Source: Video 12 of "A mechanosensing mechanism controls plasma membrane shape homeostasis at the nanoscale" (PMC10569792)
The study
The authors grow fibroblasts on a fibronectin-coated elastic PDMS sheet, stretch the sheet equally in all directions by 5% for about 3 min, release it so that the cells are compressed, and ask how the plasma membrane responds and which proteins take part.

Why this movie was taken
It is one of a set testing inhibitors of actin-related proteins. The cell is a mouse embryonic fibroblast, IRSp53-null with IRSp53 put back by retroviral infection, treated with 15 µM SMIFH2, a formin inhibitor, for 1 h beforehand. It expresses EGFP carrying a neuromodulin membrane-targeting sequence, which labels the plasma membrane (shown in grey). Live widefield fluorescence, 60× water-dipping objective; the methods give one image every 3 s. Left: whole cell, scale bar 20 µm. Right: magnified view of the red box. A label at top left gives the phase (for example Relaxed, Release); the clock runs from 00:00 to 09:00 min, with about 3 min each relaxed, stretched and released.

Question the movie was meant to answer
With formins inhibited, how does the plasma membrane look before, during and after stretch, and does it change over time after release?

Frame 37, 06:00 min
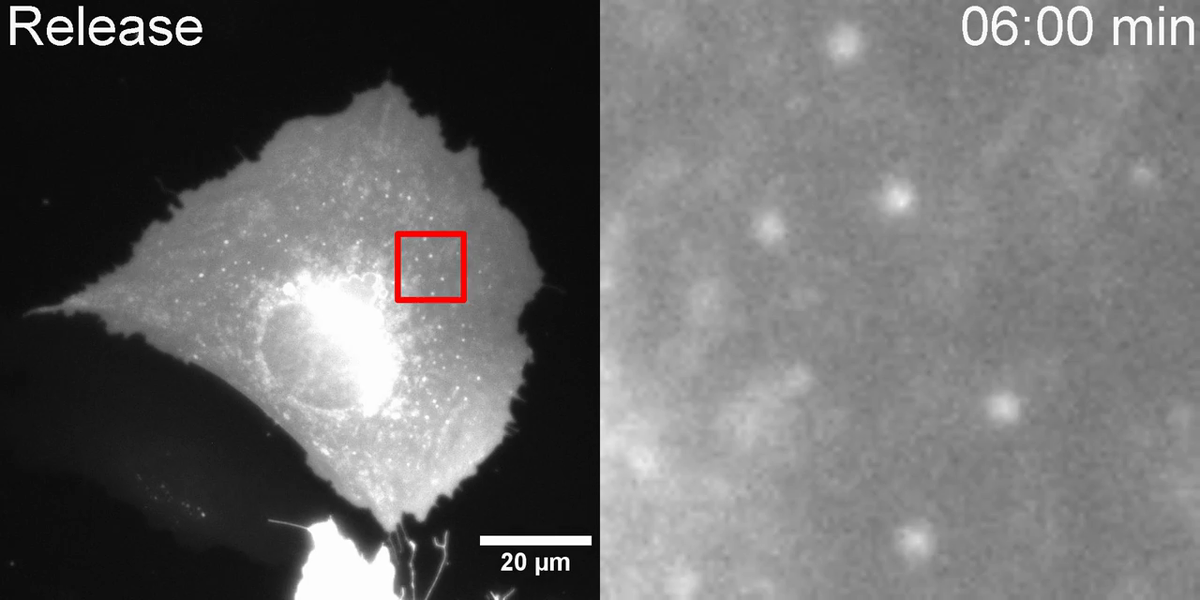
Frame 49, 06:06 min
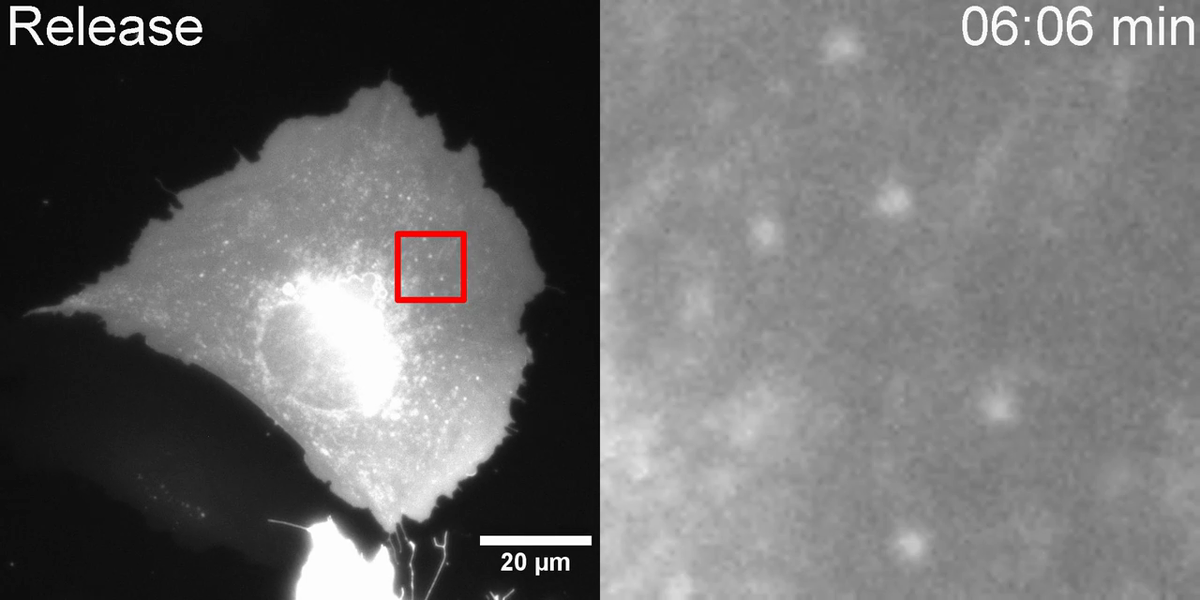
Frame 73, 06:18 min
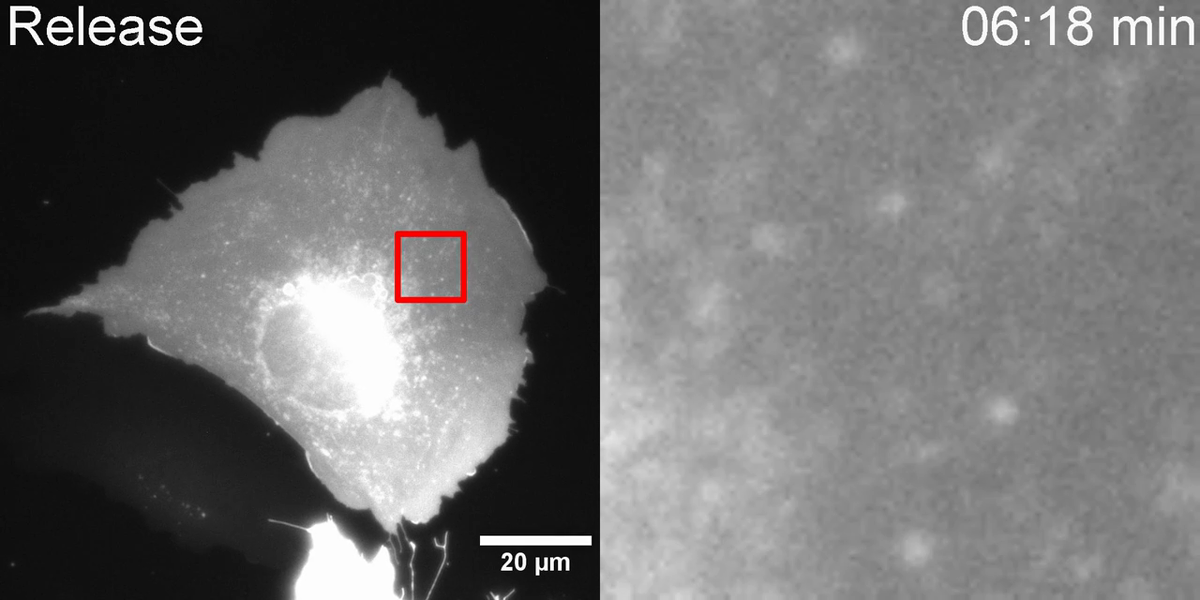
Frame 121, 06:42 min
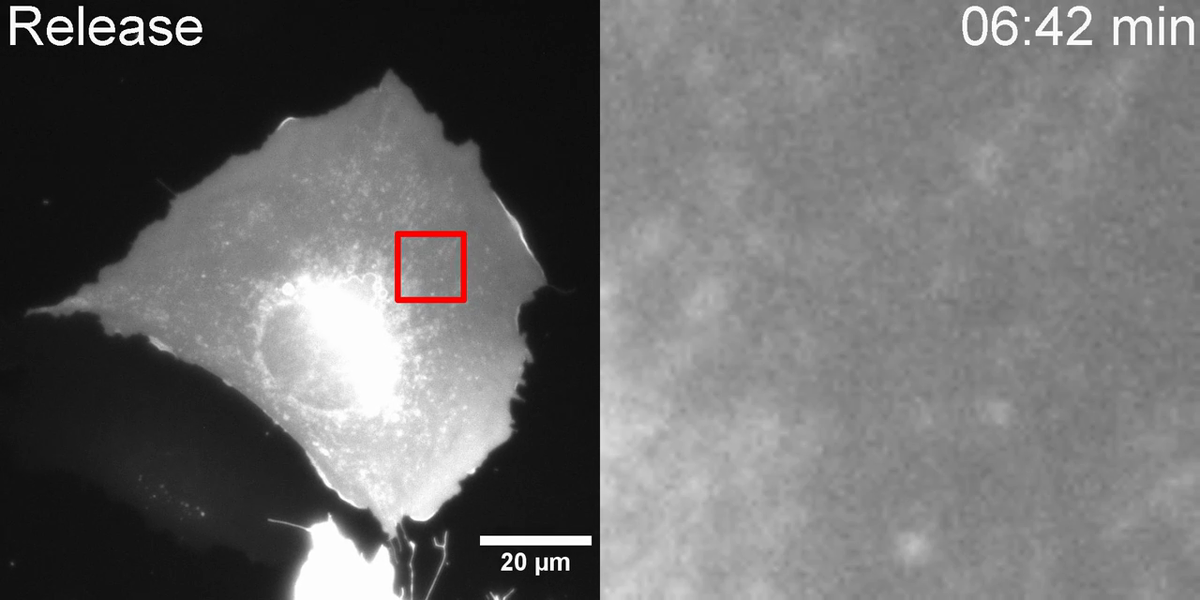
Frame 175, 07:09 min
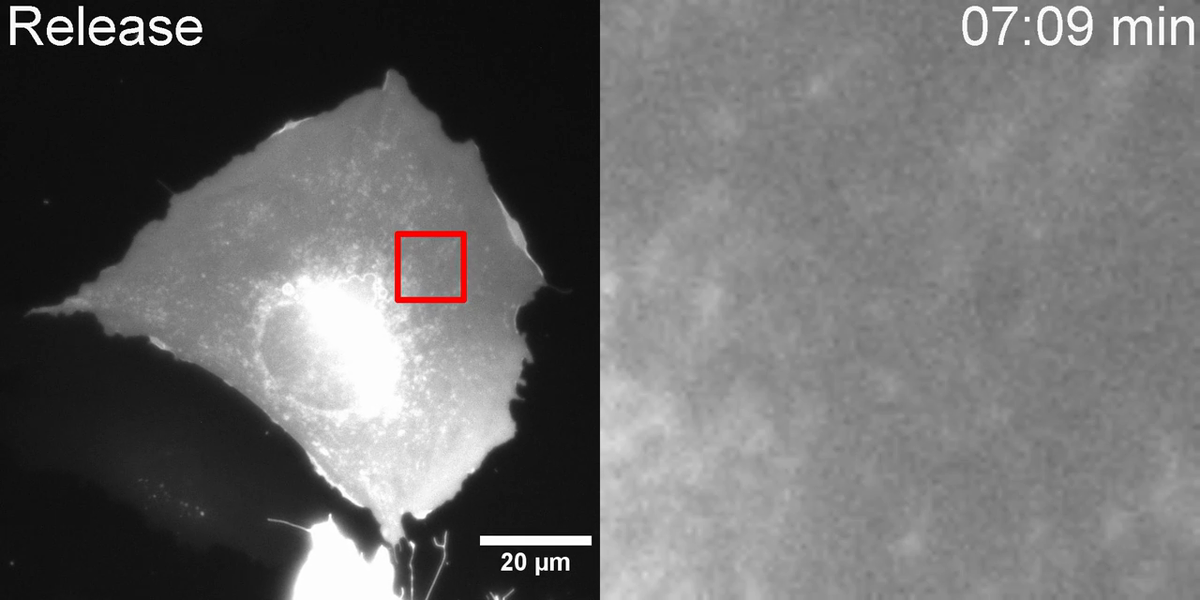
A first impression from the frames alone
Fold clearance may have two phases: a shared early drop, then loss one fold at a time. Frames: all five main spots dim together in the first seconds after release, while the footprint regains ground fastest. They then part ways: one of a close pair spreads abruptly into a smudge, its neighbour shrinks gradually, and the spot nearest the bright neighbouring cell stays compact until about 06:51. Inference: the early drop could be passive take-up of membrane by re-spreading, and the late phase a local, switch-like event at each fold such as actin recruitment or cortex reattachment. A single rate constant would hide this. Established: in other fibroblasts the reservoirs form passively and are resorbed actively. If SMIFH2 acts on only one phase, a whole-cell average could miss it.

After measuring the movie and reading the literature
Membrane folds fade early, then clear individually
After one stretched, drug-treated cell is released, its tiny membrane folds all dim at first by unequal amounts and then vanish at very different times, but only a minority show a convincing pause before loss, so two distinct phases and an on/off switch are not established.

When a stretched fibroblast is let go, surplus membrane buckles into buds about 100 nm wide, seen as bright spots. The paper averages ten spots per cell and fits one exponential. The lead proposed a shared early drop, then loss one fold at a time.

Two things count against a strong claim. No vehicle-treated movie or actin channel exists for this experiment, so an effect of SMIFH2 or actin could not be tested. And delayed loss, though present in 14 of 39 folds above a flat-membrane-noise null with small tracked regions, remains in only 3 of 39 with a wider fixed region that still finds 32 of 39 injected delays.

What is seen: all five box spots dim early, by 9-22% in 3 s, then lose half at 15, 18, 21, 30 and 57 s. D is convincing: it drops by a third, holds for half a minute at near-constant width, then goes (BIC 147 against 89). B pauses briefly, C weakly favours delay, A and E are plain exponentials. B does not spread into a smudge. Neighbouring folds do not clear together (p=0.71).

The early drop in this cell exceeds that of structures already there before release: 16% and 23% at 3 and 6 s against 2% and 4%. Yet the cell edge sharpens meanwhile, and the authors need 5-10 s to refocus, so the true first seconds are unseen. No 3-s drop occurs in the CK-666, PNB or Wiskostatin cells; in NHDF persistent structures dim nearly as much. Re-spreading overlaps in time, but early loss ignores distance to the edge. Passive take-up is untested.

Late acceleration is best supported in one untreated NHDF cell: 28 of 45 folds (13 of 45 wide), with late loss faster than mid loss in 78% of 65 folds against 50% in the null. The CK-666 cell keeps 7 of 20 in the wide region. PNB and Wiskostatin fall to 4 of 45 and 3 of 44. In the main movie acceleration has p=0.10 (n=14) and the largest 6-s loss p=0.2. 'Switch-like' is therefore not supported here. One cell per movie, chosen by the authors.

Much is anticipated: Methods say single folds could not always be fitted by an exponential, and the simulated bud falls slowly to about 36 s, then faster as its neck opens. What is left as new is the measured fold-by-fold record. Video 2 gave eight usable folds and no answer on actin (rho 0.47, p=0.24). Deciding test: raw single-fold traces, vehicle against SMIFH2 and CK-666, with focus held and actin co-imaged.

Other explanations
1. One exponential per fold, varied rates plus movement and texture noise (about 35% as full account for the main movie). For: A and E fit; wide region 3 of 39 above null. Against: D; 14 of 39 with tracking; wide region is noisier, though it still finds 32 of 39 injected delays.
2. Passive take-up by re-spreading causes the early drop (about 25%). For: footprint regains 39% of its recovery by 6 s and 62% by 12 s as folds dim; in CK-666 the footprint rises only 0.5% by 24 s and folds do not dim for 12 s. Against: early loss is unrelated to edge distance (rho -0.14); PNB and Wiskostatin footprints rise 2.6% and 1.1% by 24 s without a 3-s drop; CK-666 also blocks local resorption.
3. Refocusing distorts first frames (about 20% here, likely elsewhere). For: authors need 5-10 s to refocus; PNB first image is blurred (edge gradient 12.7 then 16.5); CK-666 persistent structures swing 1.24 to 0.89; here the edge sharpens steadily. Against here: persistent structures change 2-4%, spot width stable.
4. SMIFH2 alters one phase: not testable without the vehicle movie. Fig 4G mean starts steeper and ends higher than DMSO, but decay constants do not differ (p=0.295).
5. Pinching off: not excluded for single folds; authors report never seeing abrupt loss or vesicles.
6. Local actin burst times collapse: 8 usable of 19 folds in video 2, rho 0.47, p=0.24; undecided, and 5 of those 8 peak at the first image.

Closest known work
Nearest, opened: PMC10569792 (source). Same folds; states that single folds may not fit one exponential and models a slow-then-faster bud. Left as new: measured fold-by-fold curves, with counts of delayed folds and lack of neighbour coordination.
PMC4490354 (Kosmalska 2015, passages opened): folds form passively and are resorbed over minutes by an ATP-, actin- and temperature-dependent process; re-stretch flattens them passively; slow release sends membrane to the edge. Differs: no two phases within resorption in the passages read.
PMC8185649 and PMC5943408 (abstract openings only): related IRSp53/WAVE and CLIC/GEEC machinery, no fold kinetics. Six searches showed no single-fold two-phase study, within that limited search.

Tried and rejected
Two-exponential decay (0 of 5 box folds); smudging of B (width constant); starting size (rho -0.10); edge-to-centre wave and neighbour coordination (none, 3 cells); simple autocorrelated-noise null (5% false positives in the main movie versus 25% with real flat-membrane noise); collapse-aligned sharpness in the main movie (p=0.09 white noise, 0.3 real noise); 3-s drop as a general feature (absent in three movies, focus-confounded in NHDF); delayed loss as a general feature (wide-region test fails in main, PNB, Wiskostatin; PNB tracked p=0.095); actin timing (8 folds). Early loss correlates with half-time (rho -0.62), but the two measures share data and it was not used as evidence.

